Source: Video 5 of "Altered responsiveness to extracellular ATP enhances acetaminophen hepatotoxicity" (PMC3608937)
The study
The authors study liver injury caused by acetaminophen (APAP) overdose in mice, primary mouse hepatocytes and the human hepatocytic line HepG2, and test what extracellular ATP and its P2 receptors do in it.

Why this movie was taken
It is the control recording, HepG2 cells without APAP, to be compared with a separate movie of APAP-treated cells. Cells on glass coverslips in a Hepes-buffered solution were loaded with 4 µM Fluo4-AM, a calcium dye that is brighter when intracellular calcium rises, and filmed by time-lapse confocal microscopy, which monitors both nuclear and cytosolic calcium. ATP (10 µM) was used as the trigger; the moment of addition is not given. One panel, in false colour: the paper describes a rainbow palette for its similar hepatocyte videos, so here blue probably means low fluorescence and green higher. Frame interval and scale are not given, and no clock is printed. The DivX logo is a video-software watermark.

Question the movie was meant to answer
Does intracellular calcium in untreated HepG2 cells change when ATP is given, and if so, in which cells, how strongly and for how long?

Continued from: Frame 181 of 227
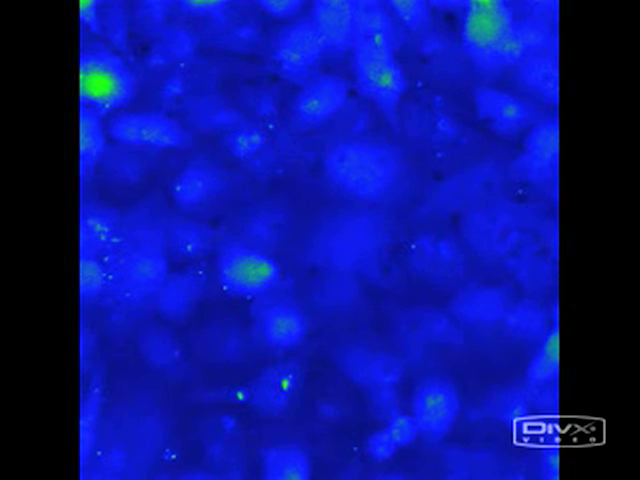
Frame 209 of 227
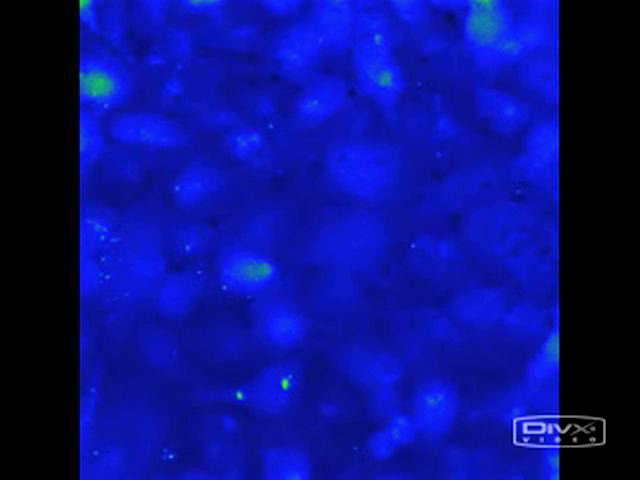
The HepG2 layer drifts further toward rest, and the repeated calcium firing dwindles to faint rises. The upper-right oscillator gives a weak seventh rise in its body and patch near 184–187, about 20 frames after its sixth, but none near 204 when the next was due. The strong top-right cell also rises clearly once more, peaking near 185, and then resumes its decline. The lower-right cell shows at most a faint rise near 200. Falling IP3 drive would explain the shrinking heights, whether ATP is being degraded by ectonucleotidases or P2Y receptors are desensitising; the movie cannot tell which. Weakening dye signal could also hide small rises.

The upper-left edge cell, sustained for so long, now loses much of its core signal, most clearly from 186 to 195. The lower left-edge neighbour of the large mottled cell fades toward background, as does that cell's nucleus, consistent with continued clearance. The compact patches, which barely followed calcium before, dim too, so bleaching probably adds to the decline. The left-central cell stays relatively bright, perhaps from retained dye or incomplete clearance.

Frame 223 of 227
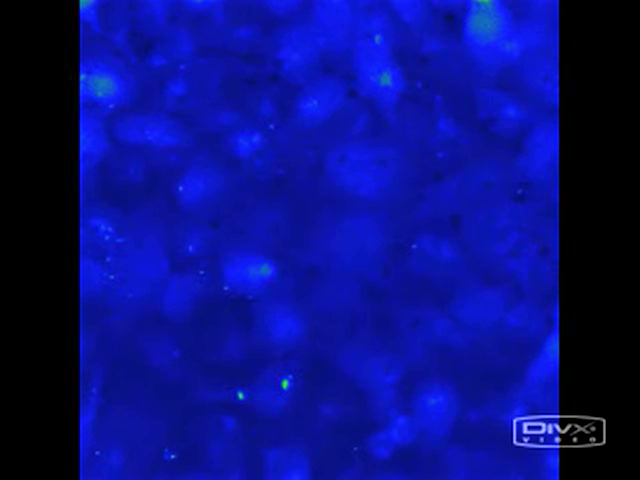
The HepG2 layer is settling toward rest with no clear new calcium release: neither repeating cell fires, and no group of cells rises together. The upper-right oscillator has now missed about two of its cycles, and the lower-right one has given nothing distinct since its fifth transient. The ATP-driven IP3 signal has therefore probably fallen below what repeated store release needs, though a small rise could be lost in the weak Fluo4 signal; the top-right cell shows a very slight one near 217.

The slowest cells are still declining. The upper-left edge cell's core fades steadily, the right-edge cell loses its remaining raised signal, and the left-central cell, which had held out, now dims until only one end stands out. Its decline makes stable retained dye a less complete explanation, although trapped dye can bleach. The spindle cell's puncta and the top-right cell change less, so uniform bleaching cannot easily explain everything; slow pumping in the long-sustained cells probably contributes. Some cells therefore took most of the recording to recover from a response that began within a few frames.

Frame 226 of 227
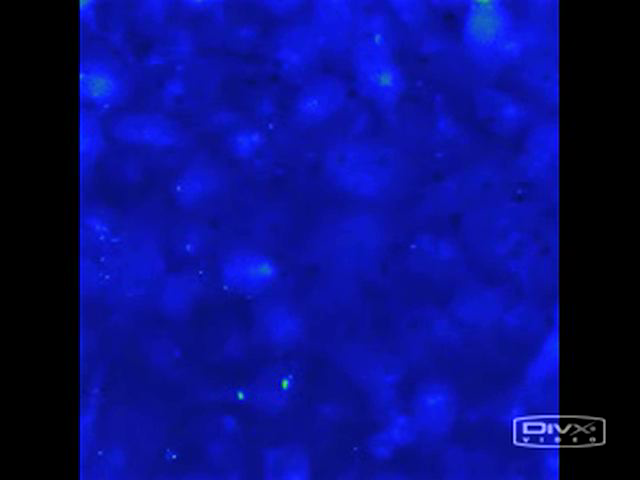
The HepG2 layer stays near rest over these last three frames, with pumps holding calcium low and no new release visible. The upper-left edge cell's core and the bright end of the left-central cell are at most marginally dimmer, too little to separate late clearance from bleaching. Both formerly repeating cells remain silent, which adds only slightly to the evidence that IP3 drive has waned. The top-right cell and the spindle cell's puncta keep their Fluo4 signal, so not every bright spot need mean raised calcium. Most responding cells are now dimmer than just before the response, which points to bleaching or dye loss on top of calcium recovery.

Across the movie, these untreated cells answer what is very probably the ATP addition with a widespread rise that spreads through probable nuclei and cytoplasm. Strength and delay vary: some cells give one transient and decline, about half show at least one further smaller rise, two fire regularly for about a hundred frames, and some recover only very slowly. Without a time scale or calibration, duration in seconds and absolute calcium cannot be given, and P2Y and P2X contributions remain unresolved.

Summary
HepG2 cells keep cytosolic calcium low by pumping it into stores and out of the cell. In other work, 10–100 µM ATP raised calcium in HepG2 cells, with P2Y11 receptors contributing; P2X agonists were ineffective in the related line Huh-7 (PMC5514908), so store release through a P2Y receptor is the likeliest route here. Until about frame 55 the layer was mostly at rest, apart from a few cells that rose or fell independently. From frames 57–59 cells across the layer brightened together, very probably because ATP had been added. Most responders were raised by 64 and the last joined by about 73, with Fluo4 signal filling cytoplasm and probable nuclei. By frame 72 recovery dominated, as expected when pumps outpace calcium supply, but it stalled around 84–94 while well over a third of responders fired a second, smaller transient. Two cells kept firing with falling height, one of them seven times up to about 186, while the upper-left edge cell stayed high past frame 180. By frames 223–226 the layer was near rest. Fluo4 dimmed slowly before the response and most responders ended below that level, so bleaching probably exaggerates the late decline.

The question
The movie answers partly. Calcium very probably does rise in untreated HepG2 cells given ATP: the layer is quiet at frame 55, rises from 57–59 and is widely raised by 61–77. Most cells respond, some strongly and some weakly, with onsets spread over about 16 frames. Some give one transient that declines by about 84–139, about half show at least one further rise, two oscillate regularly, and a few recover only after 180. The addition time is not marked and there is no vehicle control, so ATP is inferred as the cause, and disturbance from adding solution is not excluded; in the separate movie of APAP-treated HepG2 cells the rise also starts near frame 59, which fits a fixed time of addition. Duration in seconds, absolute calcium and receptor type cannot be determined, and every fifth frame repeats the one before, so frame counts overstate sampling steps.

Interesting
1. Cells oscillated, two of them regularly. The upper-right cell peaked near frames 77, 95, 114, 132, 149 and 166, then weakly near 186; the lower-right one near 68, 89, 111, 137 and 159. Many others repeated once or twice, mostly near 86–98. This could mean cell-intrinsic cycles of IP3-receptor opening and store refilling, started together by ATP and damped as IP3 drive falls. Confidence is high for repetition, low for mechanism. Block phospholipase C or SERCA, remove external calcium, and perfuse ATP steadily to see whether firing still dies away.

2. Neighbouring cells fired one after the other before the shared response (frames 8–52). This could be leaked ATP, gap-junction signalling or coincidence. Confidence is high for the events, low for coupling. Test with apyrase, gap-junction blockers and longer baselines.

3. Nuclear signal outlasted cytoplasmic signal in the large mottled cell. Both began to dim together by frame 67, but by about 127 the probable nucleus kept roughly half of its rise and the cytoplasm about a third. Calcium may leave the nucleus slowly by diffusion. Confidence is low to moderate, since Fluo4 behaves differently in nucleoplasm and the false-colour scale may not be linear. Test with nuclear- and cytosol-targeted ratiometric sensors.

